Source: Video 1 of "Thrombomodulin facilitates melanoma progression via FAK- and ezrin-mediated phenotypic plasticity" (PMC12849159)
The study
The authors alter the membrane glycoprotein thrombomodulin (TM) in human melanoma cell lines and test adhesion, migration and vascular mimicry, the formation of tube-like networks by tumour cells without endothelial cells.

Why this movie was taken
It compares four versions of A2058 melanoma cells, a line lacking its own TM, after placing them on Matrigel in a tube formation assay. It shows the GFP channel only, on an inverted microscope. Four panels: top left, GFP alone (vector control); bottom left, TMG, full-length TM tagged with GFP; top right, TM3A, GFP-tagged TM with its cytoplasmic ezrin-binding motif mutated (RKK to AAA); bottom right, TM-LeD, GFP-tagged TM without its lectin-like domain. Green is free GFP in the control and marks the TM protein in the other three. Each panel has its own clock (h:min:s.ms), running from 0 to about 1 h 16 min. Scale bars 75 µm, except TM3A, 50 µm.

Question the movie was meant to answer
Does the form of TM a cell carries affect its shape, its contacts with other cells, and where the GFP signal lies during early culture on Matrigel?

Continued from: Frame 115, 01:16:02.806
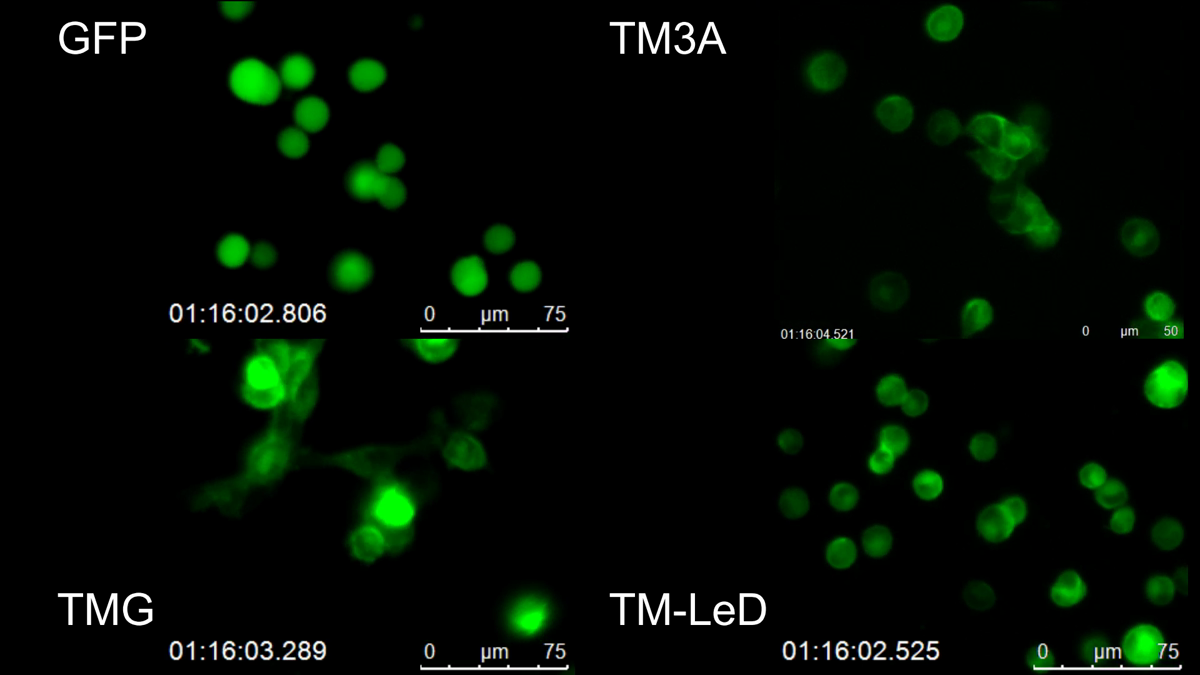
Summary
Melanoma cells on Matrigel can form networks by gripping the matrix, extending protrusions, attaching to neighbours and pulling. In other work, TM's lectin-like domain supports cell-cell adhesion and fibronectin binding, and its tail binds ezrin, which couples it to cortical actin (PMC5356543). TMG cells went furthest but started ahead: at 0 min they were clumped, and a lower cell already had two short arms. By 12-20 min the arms had a taut edge between them and the right one touched a very dim neighbour. The upper-left tail reached the middle-left group at about 44-52 min, and the left arm closed the next gap at 60-64 min. From 64 to 76 min that arm thinned to a straight strand while cells moved toward the upper-left clump, probably under actomyosin tension. TM3A groups linked through a dim cell at 24-28 min, separated by about 60 min and touched again by 72-76 min. Controls stayed largely round; two blebbing cells rounded up and one pair merged into a single oval by 28-32 min. TM-LeD cells stayed round without bridges, though one pair tightened within 20 min and stayed tight.

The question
Partly. TM form tracks with spreading: only the TMG field made long bridges, TM3A cells made short points and compact, reversible contacts, and TM-LeD cells stayed round like controls. Contact itself does not separate the lines, since control and TM-LeD pairs also tightened. The pattern fits a need for the lectin-like domain in spreading, perhaps through matrix as much as cell-cell adhesion: in other work TM raises A2058 adhesion to fibronectin, though not to collagen IV (PMC5356543). The ezrin motif may help extend or hold links. Signal location is clearest: GFP fills control cells, while all three TM forms mark rims plus interior from 0 min and brighten at shared borders, although two overlapping membranes would do this without recruitment. Single fields, TMG's head start, differing magnification and unequal expression prevent a causal conclusion.

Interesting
First, the TMG network includes cells with little or no TM-GFP. In the matching bright-field recording, the large spindle on the right has no detectable signal yet spreads and joins the chain, and the first neighbour touched is about eight times dimmer than the cell beside it. TM on one partner, secreted or matrix changes, or simply longer attachment may suffice. Sure of the pattern, unsure of the cause. Mix labelled TMG with TM-negative cells and score who spreads.

Second, the brightest TMG object is a granular, blebbing mass, probably a dying cell, that is carried about as the chain contracts. It says little about whether high TM restrains spreading. Moderately confident. Add a death marker and score only intact cells.

Third, the TM3A link forms, breaks and re-forms within about 50 min, and a solitary TM3A cell grows a thin stalk from 24-28 min and stays pear-shaped to 76 min. The ezrin motif is thus not needed to start a protrusion or contact, but may affect how long it bears load; few cells show this. Measure contact lifetimes in TMG and TM3A at matched expression and attachment time, with and without ezrin knockdown.

